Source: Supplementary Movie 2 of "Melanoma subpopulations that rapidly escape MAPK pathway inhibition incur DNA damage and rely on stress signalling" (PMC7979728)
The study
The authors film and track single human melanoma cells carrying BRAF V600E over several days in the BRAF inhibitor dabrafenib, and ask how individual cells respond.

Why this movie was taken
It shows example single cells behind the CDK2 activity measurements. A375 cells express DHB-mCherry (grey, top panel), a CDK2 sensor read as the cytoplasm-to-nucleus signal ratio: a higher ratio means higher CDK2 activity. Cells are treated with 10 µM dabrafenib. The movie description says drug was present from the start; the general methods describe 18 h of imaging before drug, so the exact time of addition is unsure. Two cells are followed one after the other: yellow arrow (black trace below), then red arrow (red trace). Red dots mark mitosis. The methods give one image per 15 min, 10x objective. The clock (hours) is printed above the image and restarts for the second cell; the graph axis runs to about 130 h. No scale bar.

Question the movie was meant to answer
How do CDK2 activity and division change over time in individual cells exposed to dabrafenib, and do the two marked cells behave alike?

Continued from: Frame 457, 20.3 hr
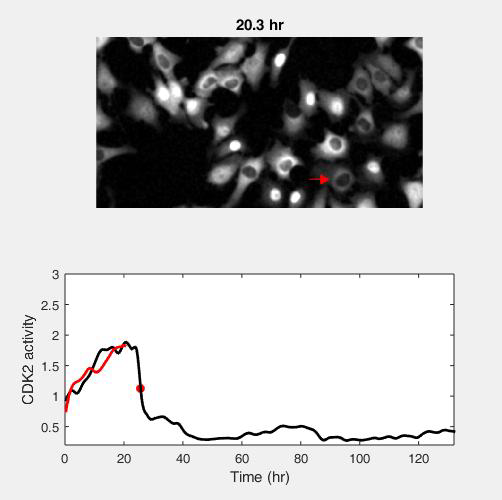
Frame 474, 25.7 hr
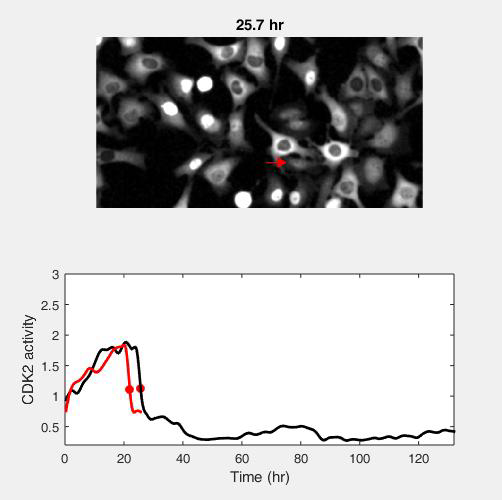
The second tracked cell has completed mitosis, about 4 h before the first did, and its daughters are back in a low-to-intermediate CDK2 state. The parent is a compact bright ball at 21.7 h and two touching bodies by 22.3 h; by 23 h the daughters are dimmer and flattening, so chromosome segregation and cleavage look normal. CDK2 activity drops from about 1.85 to 0.75 by 23 h, probably through the same mitotic reset as before, then holds there.

Two dark-nucleus cells just above divide almost simultaneously, so late-cycle cells are still finishing division; one leaves two thin, dim cells.

The tracked daughter's level is slightly above the roughly 0.65 the first daughter reached after mitosis. In untreated cells, daughters leaving mitosis with a ratio of about 0.5 or more tend to raise CDK2 and recommit, while those falling lower enter quiescence, from which some later re-emerge (PMC5608403). Under 4 h of a flat trace cannot separate these outcomes, and this dim daughter lies against a bright neighbour that could raise its ratio.

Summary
In A375 cells, BRAF V600E drives ERK and cyclin D, which start Rb inactivation so that E2F and cyclin E-CDK2 can launch S phase. Dabrafenib should starve this switch, and DHB-mCherry reports CDK2 by leaving the nucleus. The first cell's CDK2 rose from about 0.95 to nearly 1.9, and it divided at about 25.5 h. Its tracked daughter fell to 0.65 by 29 h and 0.3 by 47 h, then kept DHB nuclear to about 132 h. Small rises, to 0.5 at 74-80 h and 0.44 near 129 h, never became a committed climb. The field moved from mixed CDK2 states to mostly low ones, starting around 14 h, although some cells still divided between 40 and 62 h. The second cell climbed from 0.75 to 1.85 and divided at about 21.6 h. Its daughter also sank, to about 0.4 by 40 h and 0.3 from 72 to 90 h. CDK2 then rose smoothly past 1 by 100 h to 2.7 near 108 h, and the cell divided again at about 114 h. Its daughter fell to about 0.5 and ended near 0.55.

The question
The movie answers this clearly for these two cells. They behave alike for about 90 h: each finishes the cycle it was in, divides once and leaves a daughter that becomes CDK2-low. Then they part. The black-trace daughter stays low for about 106 h (60.3, 99.0 and 123.0 h frames, and the end of its record). The red-trace daughter escapes after about 68 h of low or falling CDK2 and divides in the same field and drug; it is the dark-nucleus cell by the cell-free gap in the 105.0 h frame, and its red trace completes the record. Early CDK2 level did not foretell this: at 74-80 h the future escapee read about 0.3 and the cell that stayed arrested about 0.5. The movie shows cell-to-cell difference in escape but not its cause, and two cells give no frequency. The early onset of nuclear DHB fits drug from the start, as the movie description says, without proving it.

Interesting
1. A second, untracked cell just beyond the gap also went from even sensor to a dark nucleus by 97-99 h and rounded at 110.3 h, close in time and space to the tracked escapee. A shared local cue, such as space at the gap or signals from neighbours, could trigger escape, or this could be chance. I am fairly sure of its CDK2 rise and moderately sure it divided. Phospho-ERK has been seen to recover under a BRAF inhibitor while only a minority of cells entered S phase (PMC2883709). Imaging DHB with an ERK reporter over many fields, and mapping escapees against free space and lineage, would test this.

2. Two adjacent cells divided at about 28 to 29 h into several lobes and left clusters of small nuclei, and a multinucleate cell by the gap (60.3 h frame) appears to descend from them. Multipolar spindles or failed cytokinesis could explain it. I am sure of the multiple nuclei but not of the cause, or that the drug is responsible. Tracking H2B and a membrane marker, with untreated controls, would separate these.

3. Very bright cells elongate and move among arrested neighbours after about 110 h. Motility may be uncoupled from cycling, or they may be a distinct drug-adapted state. I am sure of the movement but unsure of the state, because their signal is saturated. Shorter exposures and later staining for phospho-Rb and differentiation markers would help.

